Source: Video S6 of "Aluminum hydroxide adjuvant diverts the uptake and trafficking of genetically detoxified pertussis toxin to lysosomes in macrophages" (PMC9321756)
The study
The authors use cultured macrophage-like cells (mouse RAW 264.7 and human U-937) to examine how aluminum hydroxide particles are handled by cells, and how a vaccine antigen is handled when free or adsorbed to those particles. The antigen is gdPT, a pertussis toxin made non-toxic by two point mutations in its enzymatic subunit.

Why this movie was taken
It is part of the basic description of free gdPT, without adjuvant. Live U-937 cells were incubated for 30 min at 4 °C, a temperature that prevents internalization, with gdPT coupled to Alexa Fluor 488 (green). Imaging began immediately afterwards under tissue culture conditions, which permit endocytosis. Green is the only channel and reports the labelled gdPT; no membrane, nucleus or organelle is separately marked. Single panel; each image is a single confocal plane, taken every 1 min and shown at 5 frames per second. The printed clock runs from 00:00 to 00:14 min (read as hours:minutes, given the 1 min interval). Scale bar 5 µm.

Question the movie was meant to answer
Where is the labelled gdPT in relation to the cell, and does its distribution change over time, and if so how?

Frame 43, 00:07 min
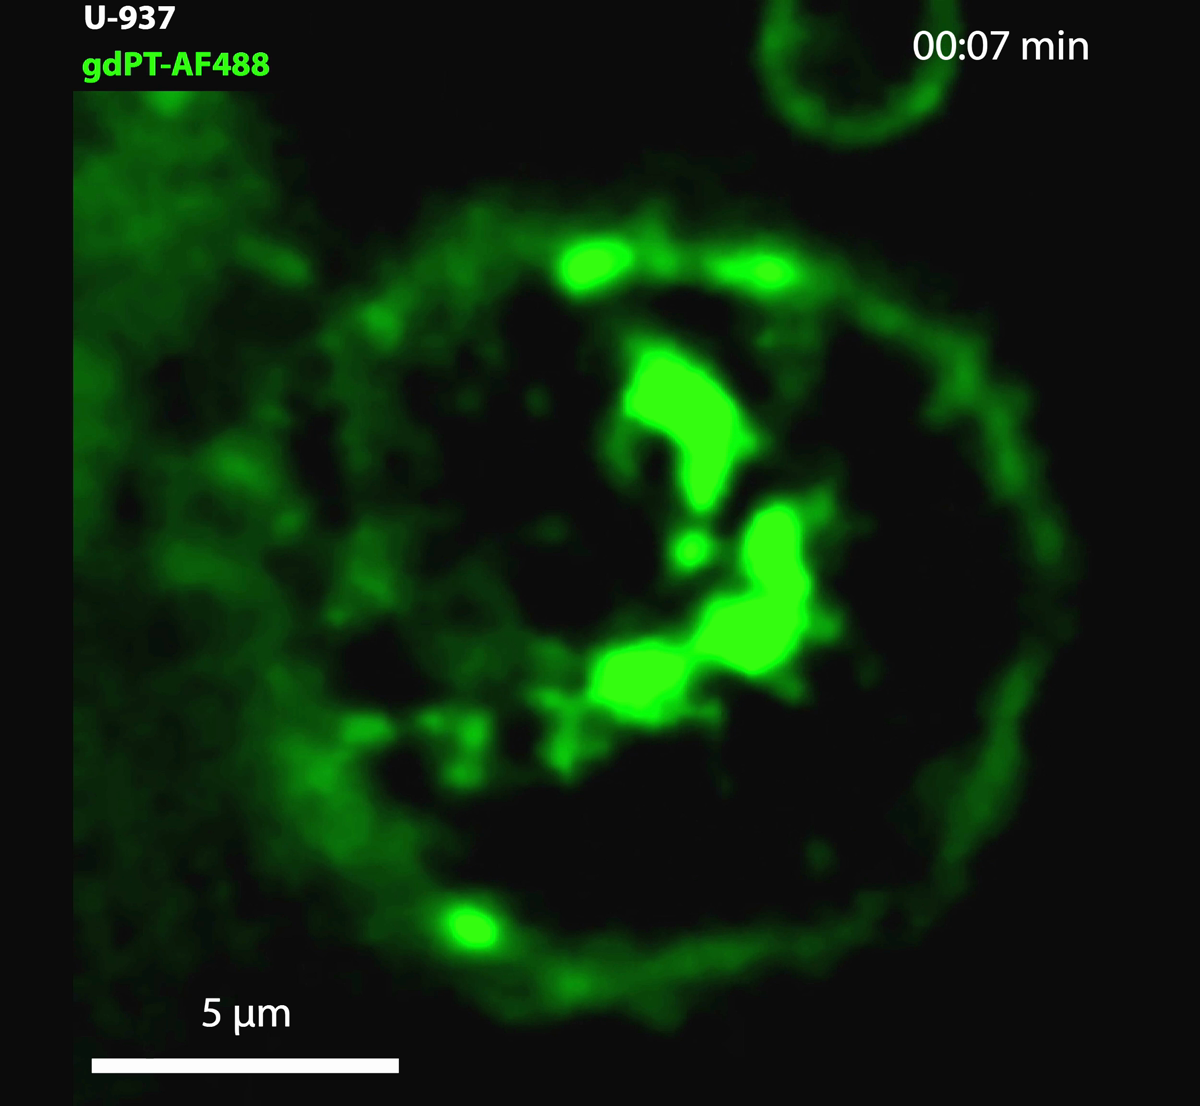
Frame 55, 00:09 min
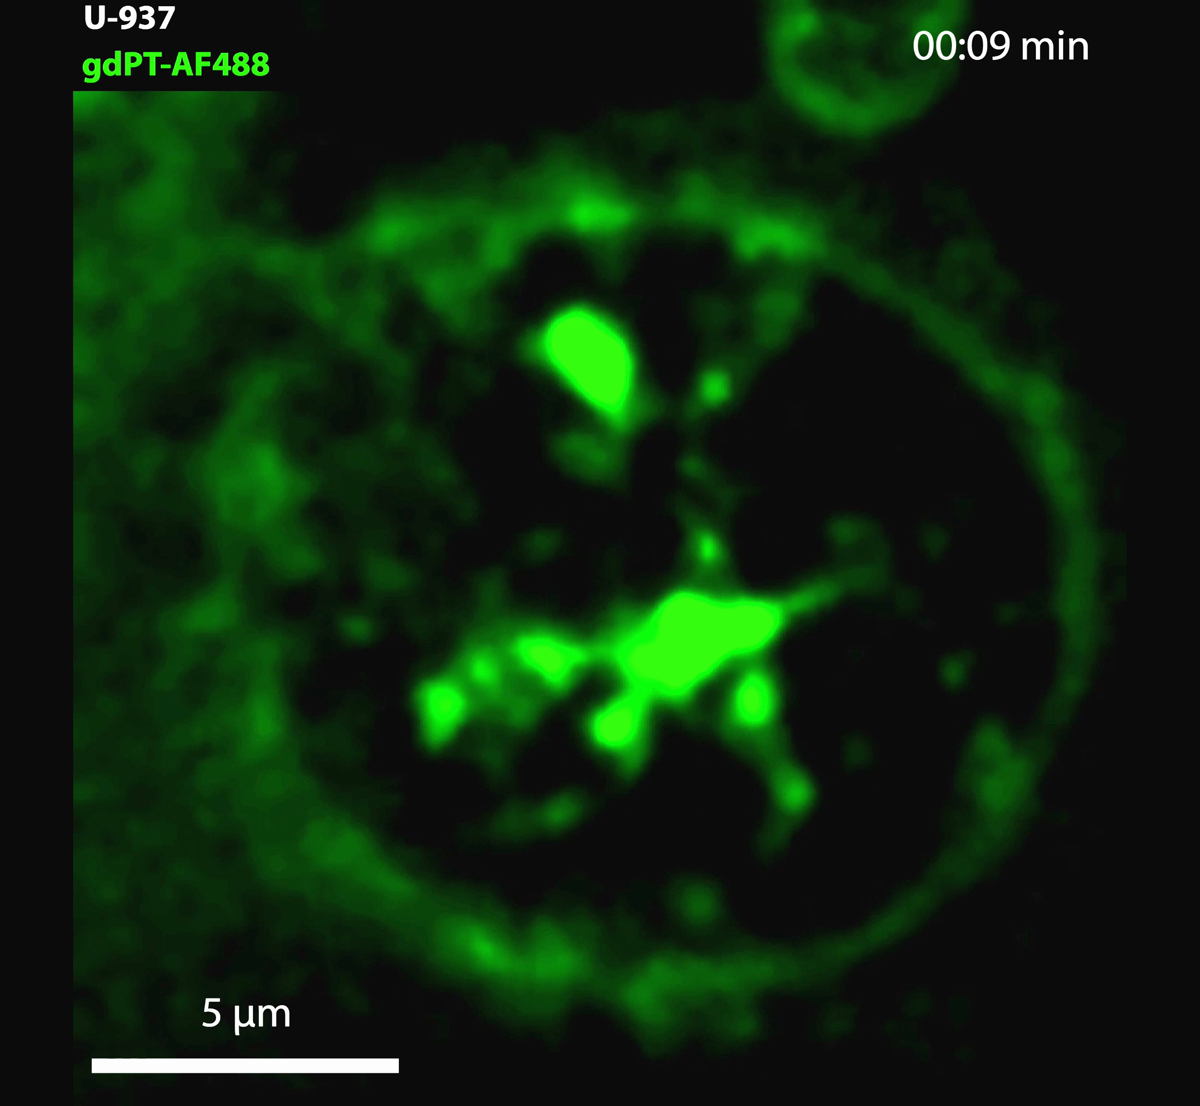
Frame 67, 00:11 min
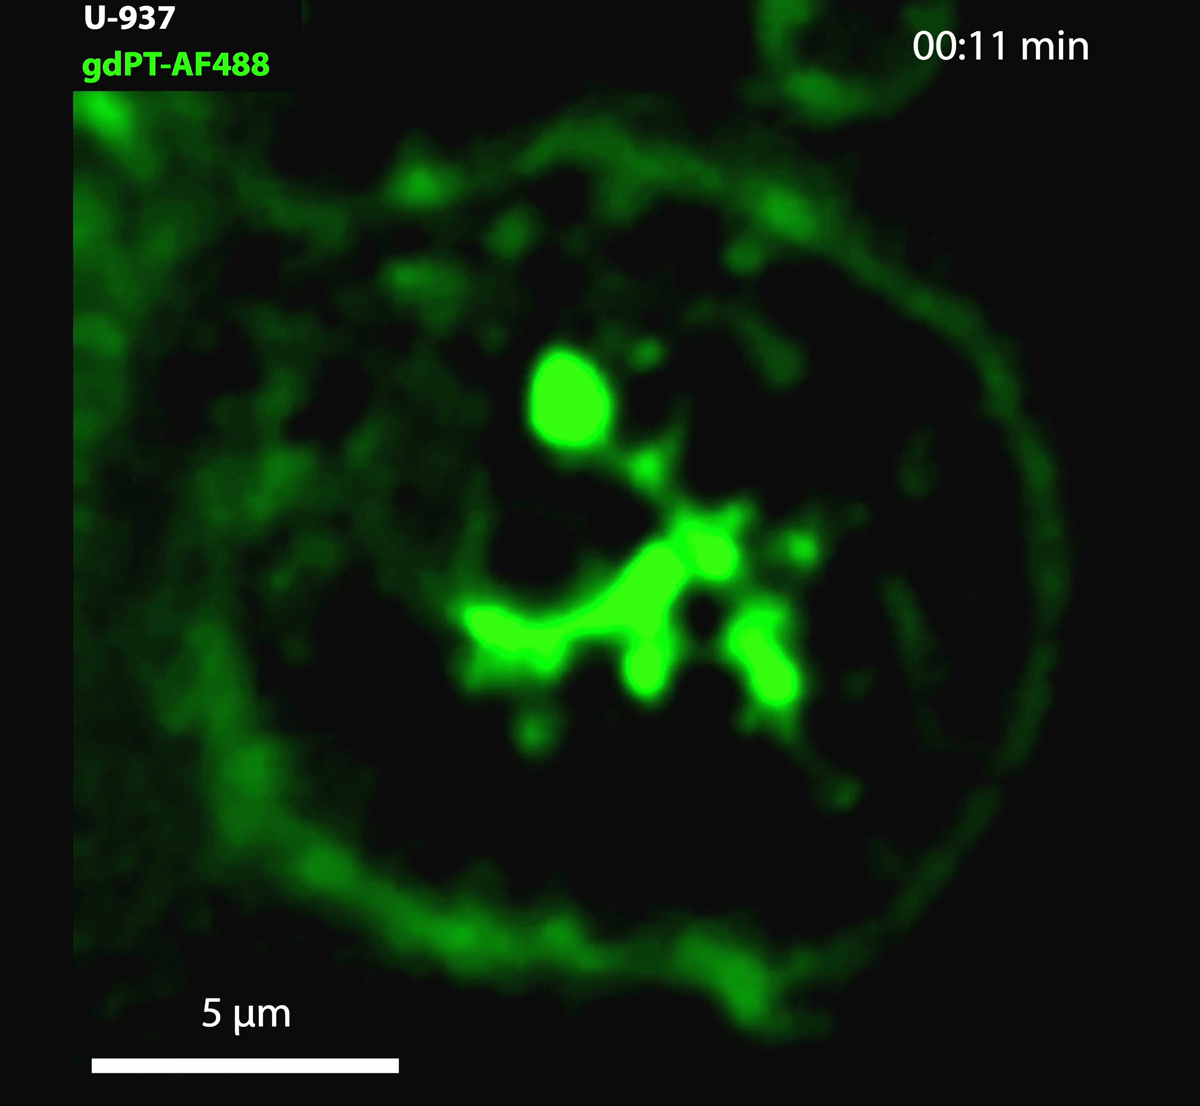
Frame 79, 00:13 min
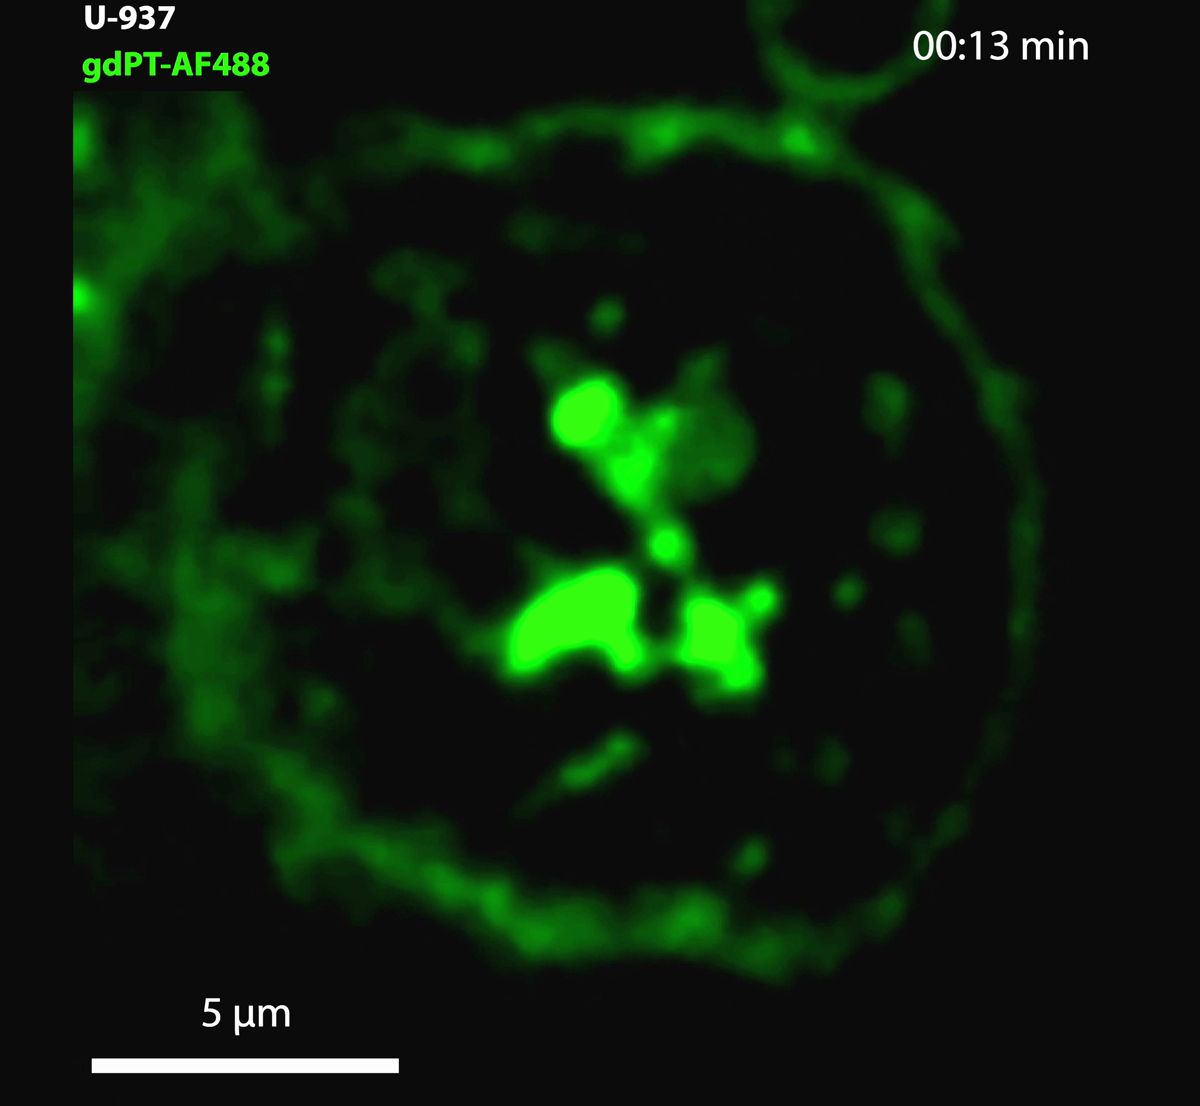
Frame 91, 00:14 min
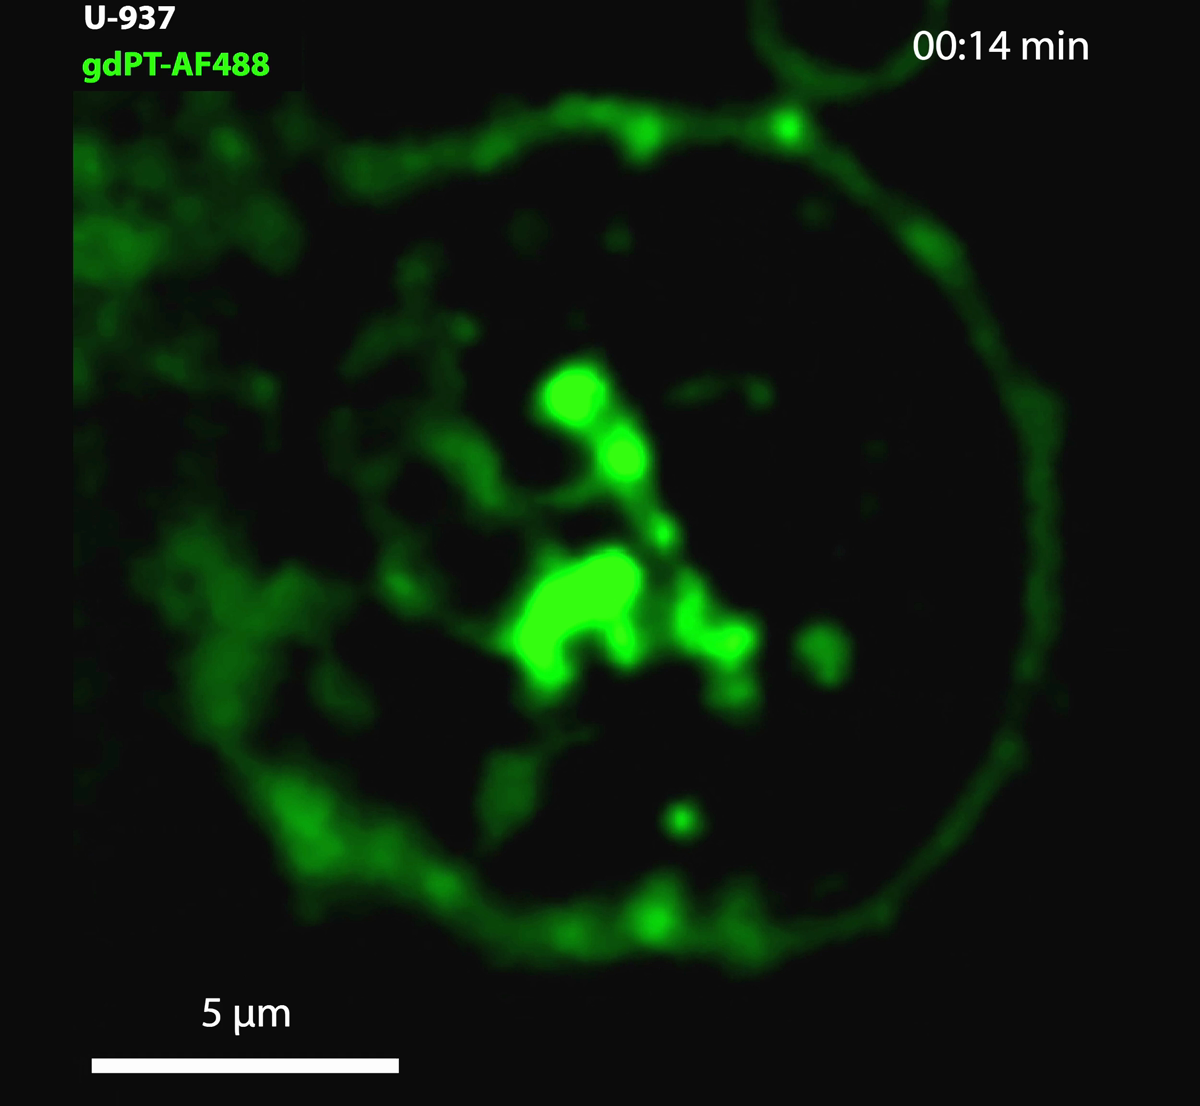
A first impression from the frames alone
A bead, bridge or rod keeps returning on the same axis between the two main compartments. At nearly every minute from 00:07 the gap holds something in line with both compartments: a bead (00:07-00:09), a dim bridge (00:10), a brighter bead (00:11), a rod (00:12), a bead (00:13) and a beaded strand (00:14). The notes treat these as separate rearrangements. Recurrence on one axis, while gap width and shapes change, suggests a lasting physical link: a thin tubule below resolution that pearls, or vesicles shuttling on one microtubule bundle. The two compartments would then be parts of one tethered system even when they look separate.

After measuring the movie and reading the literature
A shifting bridge between two toxin-filled cell compartments
In one live macrophage-like cell, fluorescent detoxified pertussis toxin appears between two bright internal compartments in all 8 one-minute images, but joins them clearly only in the last 5, which fits thin tubules that extend and break at least as well as a permanent tether.

First, what could not be tested. One cell, one plane and one colour cannot show membrane continuity, exchange or a microtubule track. No bleaching, tubulin label or second gdPT cell is available, and other opened movies carry no gdPT. The proposed lasting link is therefore undecided.

In this U-937 cell, detoxified pertussis toxin gathers within minutes of warming into an upper compartment and a central hub. Frames 43-92 contain 8 distinct images. In 8 of 8, a bead, bridge, rod or strand lies between the two.

The single axis is not confirmed. The direction from the upper compartment to the gap object ranges from 90 to 38 degrees, and the recurrent peak lies up to 1.2 um off the centroid line. A peak does recur near one place by the hub, but this is weak: surrogates match it in 2-3% of runs with a 0.4 um radius and 32-49% with 0.5 um, it fails at 0.35 um, and another spot does better. At 00:07 the bead is nearer the upper core than the hub.

Joining changes with time. Hub-facing sectors beat rotated sectors in 5 of 8 images, 00:10-00:14. They fail at 00:08 and 00:09, and 00:07 is not separable from controls. Against reading much into this, 11 of 14 other bright pairs at similar distance are joined as strongly, although most share parts of the same system.

The best-supported account is a set of endosomes that tubulate, bead, break and re-join (about 50%). The shapes are seen; breaking and re-joining are inferred, because a tube leaving the plane would look the same. Separate vesicles in a crowded centre get 20%: peaks are too dense to follow at one-minute steps. A permanent tether gets 15%, and a three-dimensional structure cut by one plane 15%.

The paper describes surface binding, uptake, then vesicles and reticular endosomes. Figs 7-10 and S4-S6 do not cover 7-14 min in one cell and show no such link. The nearest paper opened, PMC3091875, shows tubules pinching off early endosomes live; PMC8325962 shows macropinosome tubules. What remains new is one intermittent link in one toxin-loaded cell. Volumetric imaging every 1-2 s with bleaching of one compartment would separate these accounts.

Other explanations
1. Lasting thin tether. For: object in 8 of 8, joined in 5 of 8. Against: no signal above controls at 00:08 and 00:09; direction changes by about 50 degrees. A tether need not keep one direction, and a dim or out-of-plane tube is not excluded. About 15%.
2. Separate vesicles in a crowded centre, with or without a microtubule track. For: 0.23-0.43 peaks per um2 and median nearest-neighbour step of about 0.5 um, so identity cannot be followed at 1 min; rotated corridors were occupied in 8-13 of 19 cases; 11 of 14 other bright pairs joined. Against: hub-facing sectors win over rotated ones in 5 of 8. A track is untested. About 20%.
3. A 3-D network, invagination or cleft cut by one plane, with z drift. For: single plane, change of cell outline between 00:03 and 00:04. Against: smoother change after 00:10. About 15%; may combine with the others.
4. Display: duplicate frames exaggerate persistence; saturation, deconvolution and upsampling may join neighbours, most likely at 00:07 (0.76 um gap), less so across 1.4-2.1 um at 00:10-00:14. Not the whole pattern.

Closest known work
Nearest: PMC3091875 (opened, passages): live transferrin tubules pinch off the vacuolar part of early endosomes; dynasore blocks this. Same: tubule and fission. Differs: cargo, and no repeated bridge between two compartments.
PMC8325962 (opened, passages): JIP4, retromer and dynamin-2 tubules from macropinosomes in RPE-1 cells, live and CLEM. Same: tubulation. Differs: cell, cargo.
PMC8203412 (opened, passages): Rab10 tubules from RAW264 premacropinosomes move inward on microtubules. Same: macrophage line. Differs: light-driven Rac1, no toxin.
PMC9630563 (review; opened, passages): macropinosome shrinkage and tubulation in macrophages.
PMC8186482 (opened, passages): tethers of about 25 nm between late endocytic organelles by EM, far shorter than these gaps.
PMC6519169 (opened, passages): pertussis toxin in early endosomes of fixed CHO cells at 60 min; no live tubules in the passages read.
PMC9321756 (source; opened, passages): see above.
Left as new: one example, in one gdPT-loaded U-937 cell, of an intermittent link within 7-14 min of warming.

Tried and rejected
Corridor blob count: too crowded to discriminate. Cell-outline drift correction: the mask merged with a neighbouring cell. Fixed-spot anchoring: radius-dependent, with a rival spot. Straight-line profile: failed or tied its controls at 00:07 and 00:08, often as bright in other images. Other bright pairs as negative control: 11 of 14 joined, mostly not independent, so the link cannot be called special. Other movies: no gdPT. Correction: the first version named S4 and S5 as the opened movies; they are S4 and S3.

